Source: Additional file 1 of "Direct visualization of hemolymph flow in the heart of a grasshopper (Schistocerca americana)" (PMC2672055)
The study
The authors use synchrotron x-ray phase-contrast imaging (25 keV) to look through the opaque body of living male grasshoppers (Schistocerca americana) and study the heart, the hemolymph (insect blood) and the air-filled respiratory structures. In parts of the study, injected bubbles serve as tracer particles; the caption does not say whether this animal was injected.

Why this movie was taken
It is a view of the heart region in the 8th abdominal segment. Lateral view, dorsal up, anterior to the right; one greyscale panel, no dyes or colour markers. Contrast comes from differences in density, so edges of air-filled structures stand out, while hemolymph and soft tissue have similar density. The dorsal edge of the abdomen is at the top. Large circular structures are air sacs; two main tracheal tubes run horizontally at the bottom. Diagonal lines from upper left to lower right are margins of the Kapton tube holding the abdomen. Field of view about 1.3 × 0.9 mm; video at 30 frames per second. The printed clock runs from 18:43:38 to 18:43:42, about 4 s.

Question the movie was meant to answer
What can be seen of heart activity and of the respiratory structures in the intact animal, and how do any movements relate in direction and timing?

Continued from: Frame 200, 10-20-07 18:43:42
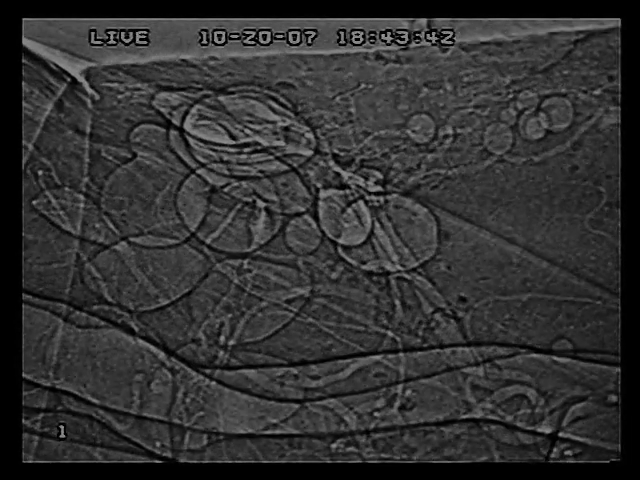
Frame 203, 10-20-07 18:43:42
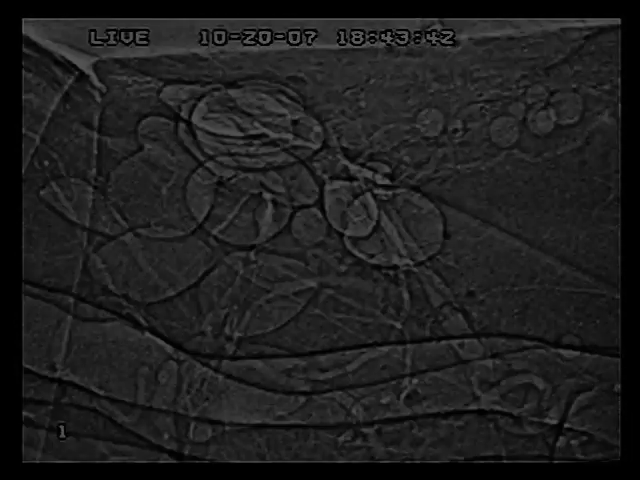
The grasshopper ends its brief pause and possibly begins another expiratory stroke, with tissue movement again ahead of any real emptying. Over about 0.1 s, barely moving at first and then accelerating, the folded sac advances roughly 20 µm and rises about 15 µm. The bulb, the small round sac and the anterior round bodies follow almost the same path. The tube margin shifts with them by more than half as much, so animal and tube are partly moving together and abdominal shortening need not explain it all.

Gas volume has changed little. The bulb and posterior sacs stay open, but the oval sac overlapping the bulb flattens along its ventral edge, as it did just before the previous collapse. Rising hemocoel pressure may be buckling this soft wall first.

The main trunk rises about 20 µm and its bend moves forward with the dorsal tissues, so its recent lift now looks more like part of this shared movement than separate gut motion. In the last frame the slender trachea beneath the round bodies starts ventrally by about 13 µm, after a plateau like the earlier ones. The heart region is probably beginning to fill again.

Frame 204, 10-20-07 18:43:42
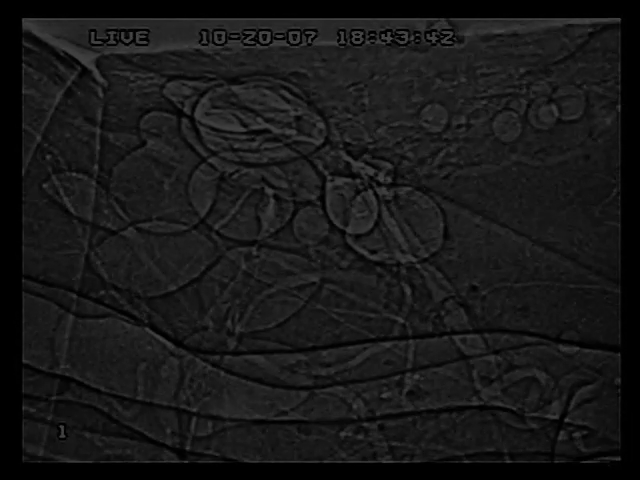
The grasshopper's possible expiratory stroke moves tissue without yet expelling visible gas. The folded sac rises roughly 8–9 µm and advances 5–7 µm. The anterior round bodies, the dorsal notch and the main trunk take a similar step, and the tube margin shifts by the same amount. The animal and its holder are therefore moving together, so this lift is weak evidence for abdominal shortening.

The bulb, posterior spindle and rounded sacs stay open. Two overlapping posterior sacs show a slightly thicker zone of overlap, probably from sliding rather than filling. The oval sac beside the bulb has a smooth, rounded outline, so the ventral flattening I read as early buckling has not progressed, and my call that expiration may have begun is now less secure. Gentle dorsoventral compression, gut movement or slight body tilt could contribute.

One structure does not share the lift. The slender trachea beneath the round bodies drops a further 17 µm relative to them, so the heart region probably keeps filling while the sacs stay full. The small round body beneath the folded sac rises nearly as far as its neighbours, as expected of an attached structure rather than one drifting in hemolymph.

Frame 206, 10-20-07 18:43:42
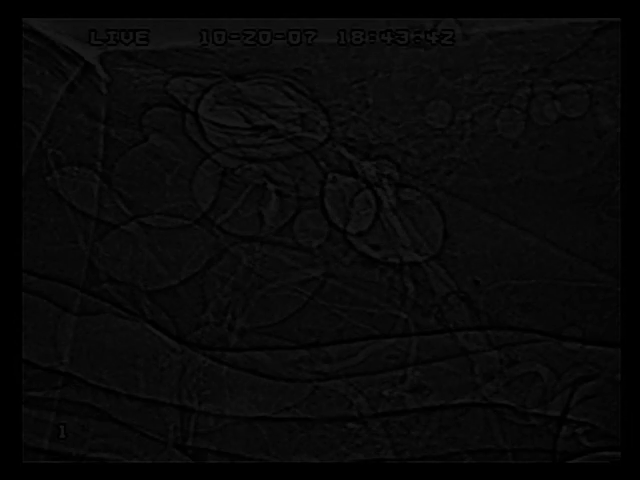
The respiratory tissues continue their dorsal and slightly forward lift over about 0.07 s, with no more than a hint that the sacs are losing fullness. The folded sac, the anterior round bodies, the dorsal notch and the lowest part of the main trunk's bend all rise roughly 6–10 µm, and most advance 3–8 µm. The tube margin shifts equally, so most of this is animal and tube moving together rather than a clear expiratory stroke.

The oval sac overlapping the bulb becomes more pointed as its posteroventral edge straightens, and the posterior spindle looks slightly narrower. These soft walls also deformed early in the previous collapse, so a third expiration may be starting. Tilting could mimic such small changes, and the bulb stays broad, so emptying is not established. The dimming is not gas loss.

The heart region probably continues to fill: the slender trachea beneath the round bodies descends another 35 µm or so relative to them, faster than any neighbouring tissue moves and against the shared lift. The small round body beneath the folded sac rises only about 5 µm, lagging slightly, perhaps because it lies at another depth or is loosely attached.

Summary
A grasshopper moves respiratory gas by pumping its abdomen. Rising hemocoel pressure squeezes soft air sacs, and falling pressure lets them refill, while stiffer tracheal trunks stay open. Its heart beats in the same hemocoel. Pressure was not measured here, so it is inferred from sac shape and body movement.

At 18:43:38 the segment finished a small forward and dorsal stroke, probably late expiration. The sacs then opened as the segment moved backward, filling into 18:43:39. The next forward stroke collapsed the compliant sacs late in 18:43:39, mostly within 0.2 s, and they refilled in 18:43:40. The main trunk next rose by over 100 µm while the sacs stayed open, and partly sank again in 18:43:41. A second collapse and refill followed in 18:43:41, taking about half a second. By 18:43:42 the sacs were full; a last lift was shared with the tube and is weak evidence for a third expiration.

Throughout, a slender trachea beneath the anterior round bodies swung about 100–130 µm ventrally and back, four times at regular intervals of about 0.88 s, with a fifth descent beginning.

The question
The movie answers it well. The heart wall cannot be traced, but the slender trachea very probably reports the beat, at about 1.1 Hz (68 per minute). Dorsal vessel rates of 0.92 and 2.1 Hz are reported for Schistocerca (PMC10036482). The fast dorsal snap is probably contraction, because one round body above moves toward the trachea as it rises. The ventral swing is probably filling.

Heart and ventilation were not locked. Dorsal snaps came with sacs full at 18:43:39, filling at 18:43:40, full at 18:43:41 and nearly refilled just before 18:43:42. The two strong collapses overlapped ventral swings, but the first swing came as sacs opened. The two clear pumping strokes are too few for a reliable ventilatory rate.

Expiration carried the tissues forward and usually dorsally; inspiration carried them backward and ventrally. In both collapses forward movement ran ahead of emptying, and the tube stayed almost still, so the animal itself shortened. In the backward drifts, the early part of the first forward stroke, the trunk lift and the last lift, tube and animal moved partly or wholly together, which limits exact directions.

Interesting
1. The third heart filling was slower and only 60–70 µm deep, coinciding with the trunk's dorsal lift, yet the next snap came on time. Visceral crowding may limit filling without resetting the beat. I am confident of the smaller swing, less so of the cause, with one example. Recording heartbeat during controlled gut movement or abdominal compression would test it.

2. The trunk's dorsal lift in 18:43:40 was not followed by general emptying. Part was a shift of animal and tube together; the rest belonged to the viscera. Gut contraction, body roll or compression with closed spiracles could explain it. I am confident of the uncoupling, unsure of the driver. Imaging gut and spiracles together with abdominal muscle recordings would separate these.

3. Neighbouring sacs do not fill together. The bulb opened last and abruptly at 18:43:41, while the folded sac kept creases even when open. Wall stiffness, folding or airway resistance may set each sac's threshold. Measuring sac area against hemocoel pressure, then sectioning the walls, would test this. The small round bodies stayed circular; one measured kept a diameter near 69 µm through both collapses. The title card says no bubbles, and they kept their neighbours, so firm attached air-filled structures seem likelier than tracers, though their identity is open. Tomography for attachments would settle it.

